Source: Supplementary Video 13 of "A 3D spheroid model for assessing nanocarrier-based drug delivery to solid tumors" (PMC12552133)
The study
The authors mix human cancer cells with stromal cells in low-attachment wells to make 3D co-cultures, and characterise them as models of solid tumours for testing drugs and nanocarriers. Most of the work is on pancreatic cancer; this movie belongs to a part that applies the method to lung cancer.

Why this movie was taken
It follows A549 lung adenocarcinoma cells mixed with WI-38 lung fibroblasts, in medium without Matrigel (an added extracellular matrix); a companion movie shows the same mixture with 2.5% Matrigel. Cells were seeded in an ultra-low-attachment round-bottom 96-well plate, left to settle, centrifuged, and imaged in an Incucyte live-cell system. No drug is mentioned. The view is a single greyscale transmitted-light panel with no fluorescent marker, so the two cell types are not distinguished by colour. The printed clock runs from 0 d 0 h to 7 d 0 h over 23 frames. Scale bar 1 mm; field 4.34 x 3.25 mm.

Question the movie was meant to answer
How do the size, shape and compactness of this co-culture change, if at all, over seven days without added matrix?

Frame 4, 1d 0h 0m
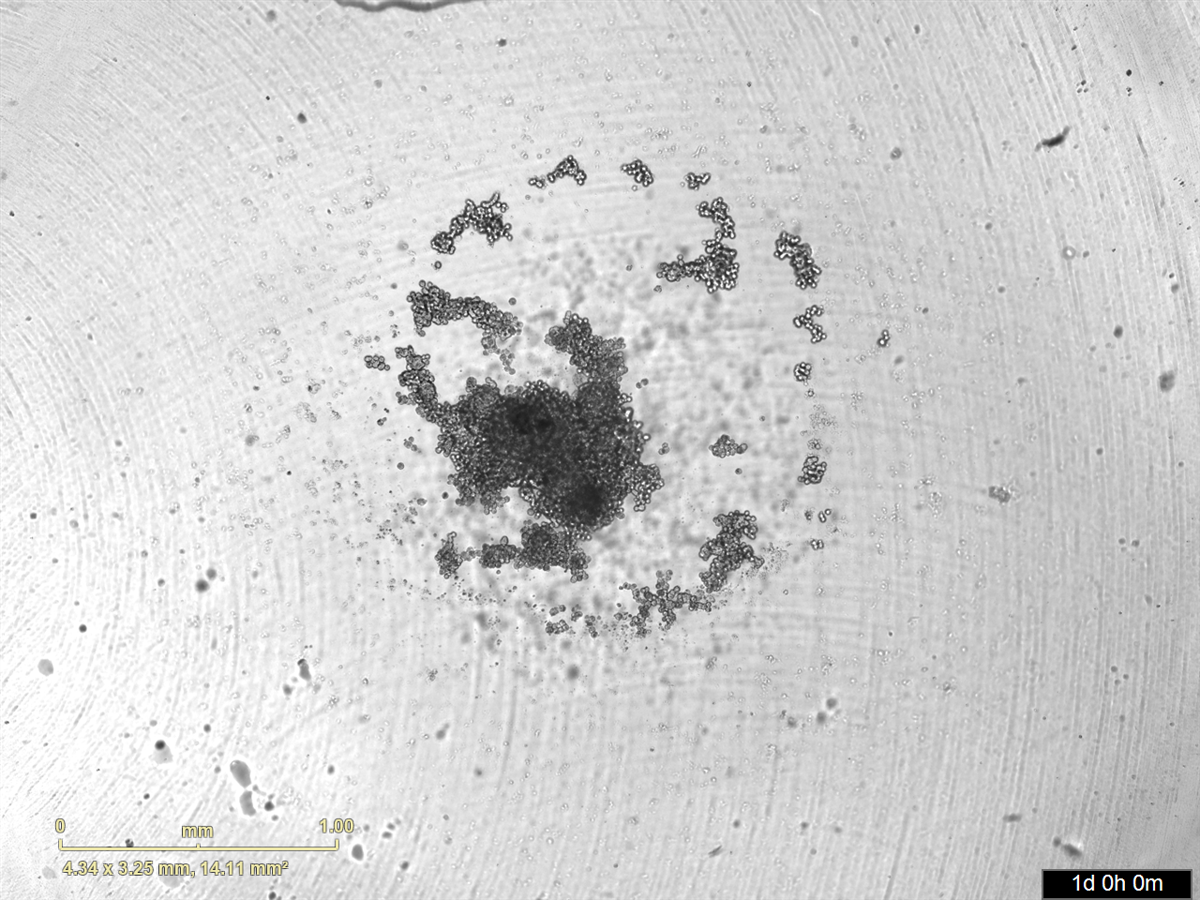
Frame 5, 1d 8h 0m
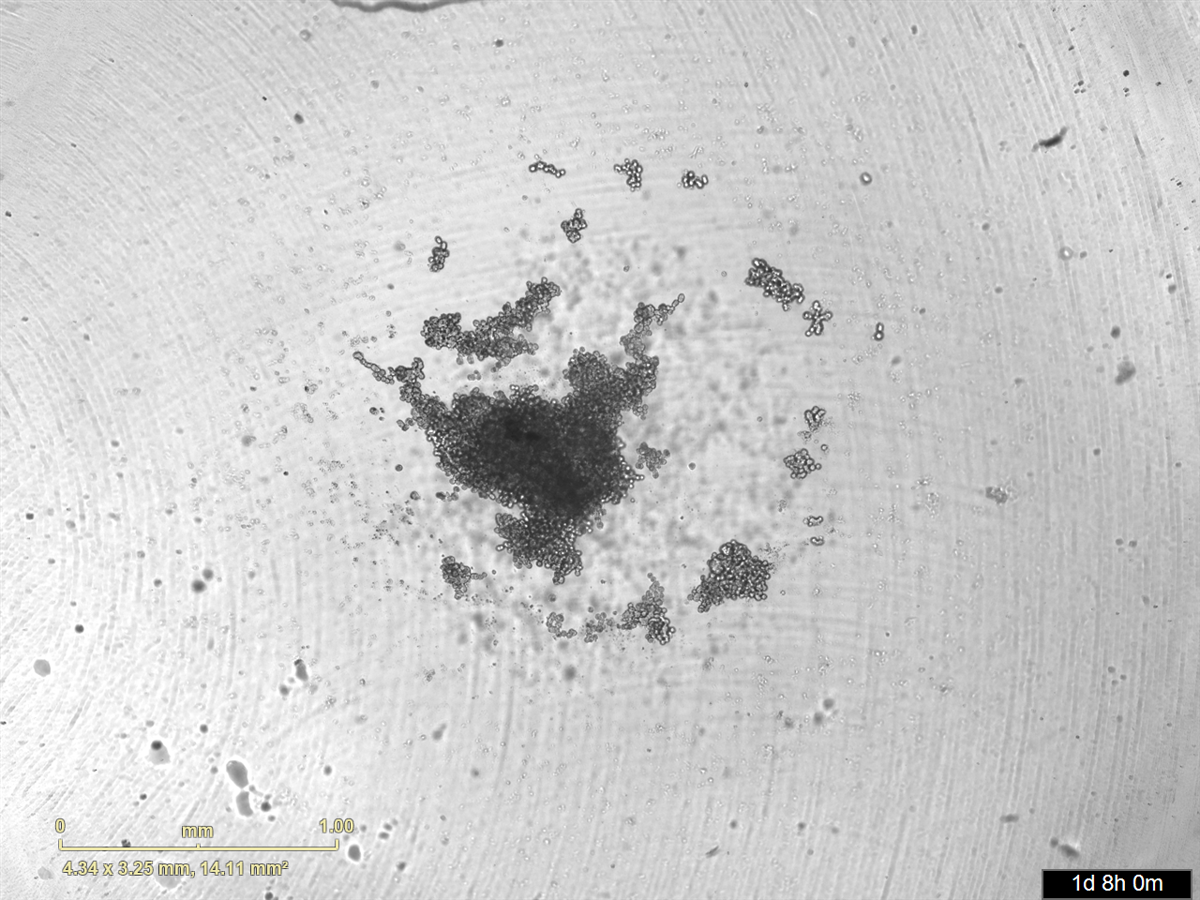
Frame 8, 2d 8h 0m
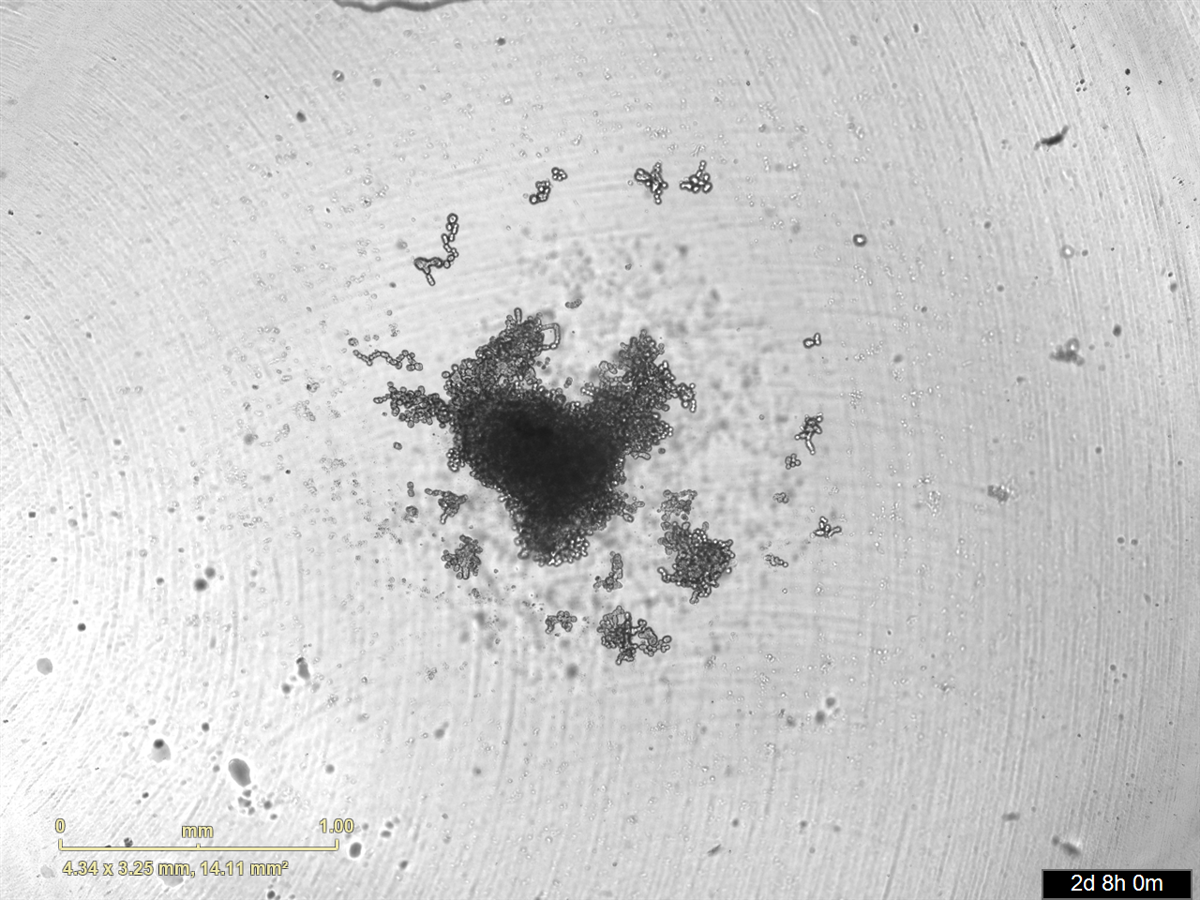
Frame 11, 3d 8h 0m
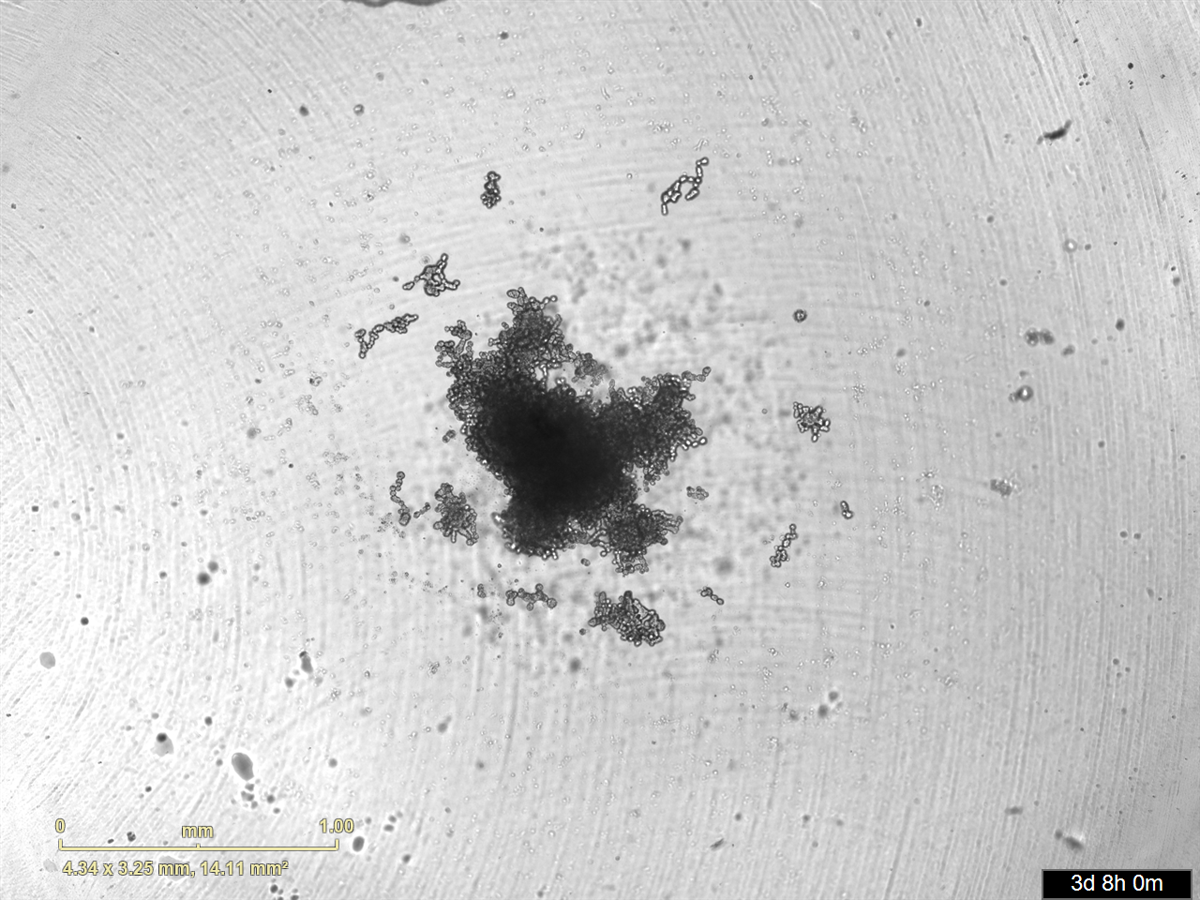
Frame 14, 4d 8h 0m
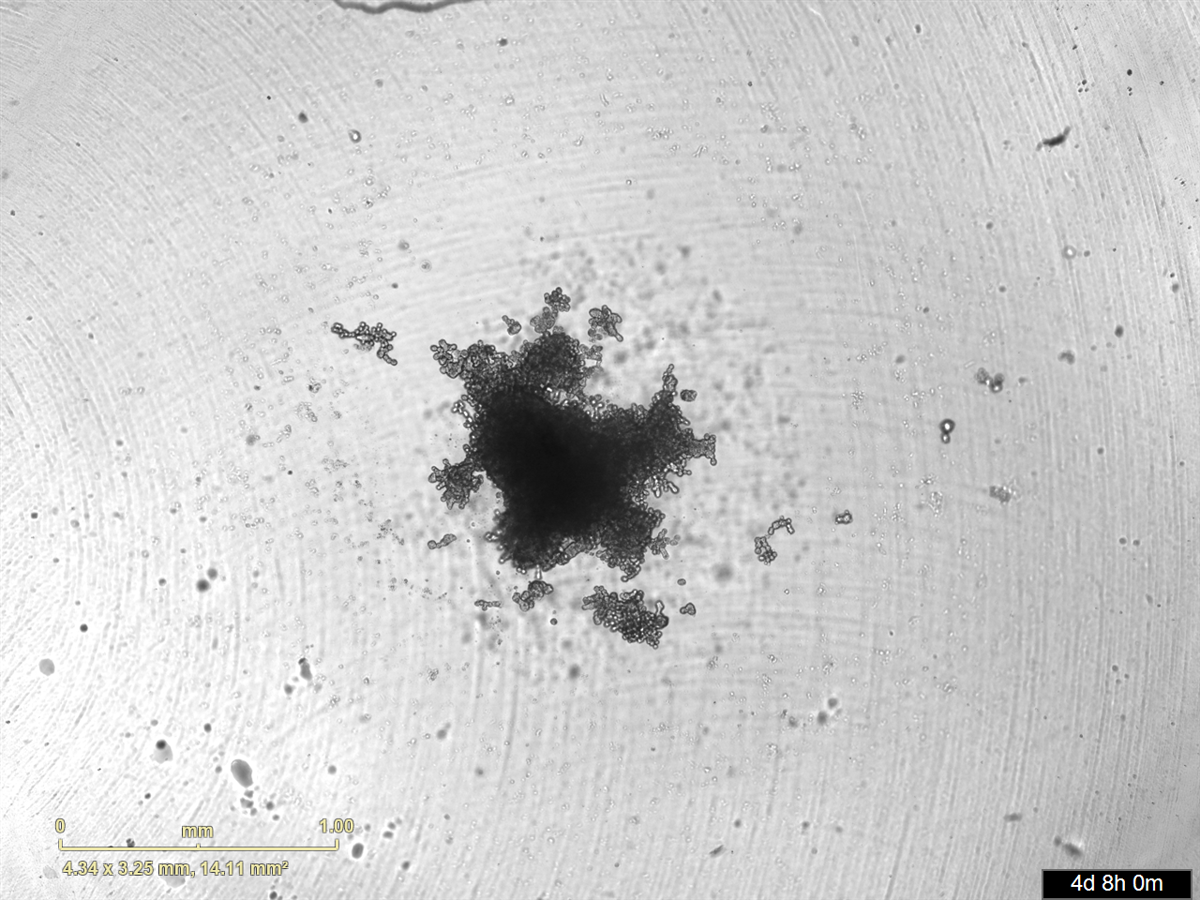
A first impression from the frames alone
A remote cell group seems to travel slowly inward for days after an initial stationary period. Seen: in the thumbnails a small group at the far right seems to hold its place from 0 h to 1 d. It then shifts toward the aggregate in most later frames up to 7 d, picking up or joining a second small group. By eye it covers roughly 0.8 mm in about six days, only a few micrometres per hour on average. Marks on the plastic, including a small static object at a similar distance on the same side, do not move, so this is not field drift. Notes 9 and 10 mention only the late approach. Inference: a free clump settling down a curved well should either come in quickly or stay stuck. Slow, sustained motion after a delay fits crawling, weak adhesion with intermittent slipping, or directed movement toward the aggregate. Identity across 8 h gaps is probable, not certain.

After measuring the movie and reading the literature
Stray cell clump creeps inward over six days
One small clump of cells stranded about 2 mm from the centre of a round-bottomed well stayed still for a day and then crept about 1 mm inward over six days in uneven steps; whether it slid down the curved wall, crawled, or was drawn to the main cell mass could not be tested.

The cause of this movement could not be tested: the paper's movies include no beads, fixed cells, aggregate-free well or fast imaging, and two attempts to locate the well bottom from marks in the plastic disagreed. What follows is one clump in one well.

In this A549:WI-38 culture without Matrigel, a small clump lies about 2.0 mm from the centre of the seeded disc, near the right edge. After registration it holds its place within about 15 um for 24 h, then moves inward in 17 of 18 intervals, ending 0.97 mm from the disc centre: 1067 um in 144 h, 7.4 um/h. The observation is real and larger than the first reader judged. The 'second group' is probably part of the same clump: a round piece separates by frame 10, a small piece is left behind, and the first two rejoin at frames 17-18.

The motion is uneven, from -18 to 146 um per 8 h. The abandoned fragment moved inward in only 6 of 10 intervals, with one 169 um jump. The clump sharpens as it approaches (rho = -0.92) while static marks do not, which fits descent of a curved wall, though growth contributes and the fragment's own trend is not significant.

A free clump would settle in seconds to minutes (textbook estimate), so something holds this one. I favour weak adhesion with slipping (about 55%). Against it, the round piece took a roughly 130-200 um sideways step back toward its neighbour, and the mean speed equals ordinary crawling. Directed travel is neither shown nor excluded: the net heading (0.6 deg, interval -16 to +20) fits both the disc centre and the aggregate.

Other movies are mixed. In Video 1 (PANC-1) one remote clump held about 30 h, then covered about 840 um in about 9 h, too fast for ordinary crawling. In the Matrigel partner movie 1 of 3 clumps held and then moved roughly 250 um inward in two days. In Video 3 (BxPC-3) 0 of 4 moved from about day 3 to day 10. Hold-then-move thus appears in 2 of 3 movies opened, but not in every clump.

The paper does not report it: the text calls these cultures loose aggregates, and Fig. 6A is cropped close to the mass. Gravity's effect on cells in concave wells is known (PMC6023212), as is directed coalescence in Matrigel, with A549 non-aggregating (PMC10483614). What remains new is a timed multi-day track of one clump, of modest interest.

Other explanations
1. Crawling or cell rearrangement, downhill-biased or by chance persistent (about 25%). For: 7.4 um/h is within crawling speed, shape changes every frame, B's sideways step. Against: A and C share one large jump. 8 h sampling cannot separate it from slipping.
2. Directed attraction to the aggregate or between pieces (about 12%). For: persistence 0.80; 17 of 18 steps inward; B deviates toward the aggregate's side of the image and later rejoins A; the Video 14 clump also moves toward a spheroid. Against: net bearing of A 0.6 deg is nearer the disc centre (1.9) than the aggregate (7.9), but its interval -16 to +20 includes both; no bridge seen; A549 was a non-aggregating line in Matrigel. Video 3 clumps ignore both the slope and the spheroid, so they favour neither.
3. Medium flow or plate disturbance (about 5%). For: A/C correlation. Against: weak rank correlation, B's largest step falls in another interval, no link to stage offsets.
4. Tracking error or field drift (about 3%). Against: registered to static marks; a single such clump in that region until it splits.

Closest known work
All opened by passages, not in full.
PMC6023212, nearest in mechanism: states that gravity influences horizontal movement of cells in concave microwells. What is left as new: only a timed multi-day hold-and-creep track of one clump on a low-attachment wall.
PMC10483614, nearest to the directed reading: clusters in 3D Matrigel migrate toward each other through protrusions, with soluble cues hypothesised. Differs: matrix, no curved wall; A549 shown as non-aggregating.
PMC5338862: melanoma aggregates in Matrigel coalesce through facilitator cells and contracting cables. Differs: matrix; no cable seen here.
PMC8074759: floating A549 cells on poly-HEMA cluster through actin protrusions. Differs: short range, no remote clumps.
PMC7787963: fibroblast motility governs aggregation on flat low-attachment plates; U-bottom wells gather cells even when motility is reduced. Differs: hours, mouse fibroblasts, no clump tracks.
PMC8378843: twin A549 spheroids alter outgrowth on collagen gel, not on plastic.

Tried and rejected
Well centre from machining marks and radial-profile variance: inconsistent, discarded. Heading test: undecided; the aggregate centre used (545,470) is approximate, as its segmented centroid shifts with time. Automated linking across the ring and in the other movies mixes groups, static marks and identity swaps; guide only. Stage-jump cause: no correlation. My earlier wording that Video 14 clumps only grow in place was wrong: 1 of 3 moved. My earlier timing for Video 1 (about 12 h) is corrected to about 9 h. My earlier use of the Video 3 clumps as evidence against attraction is withdrawn, since they ignore slope as well.

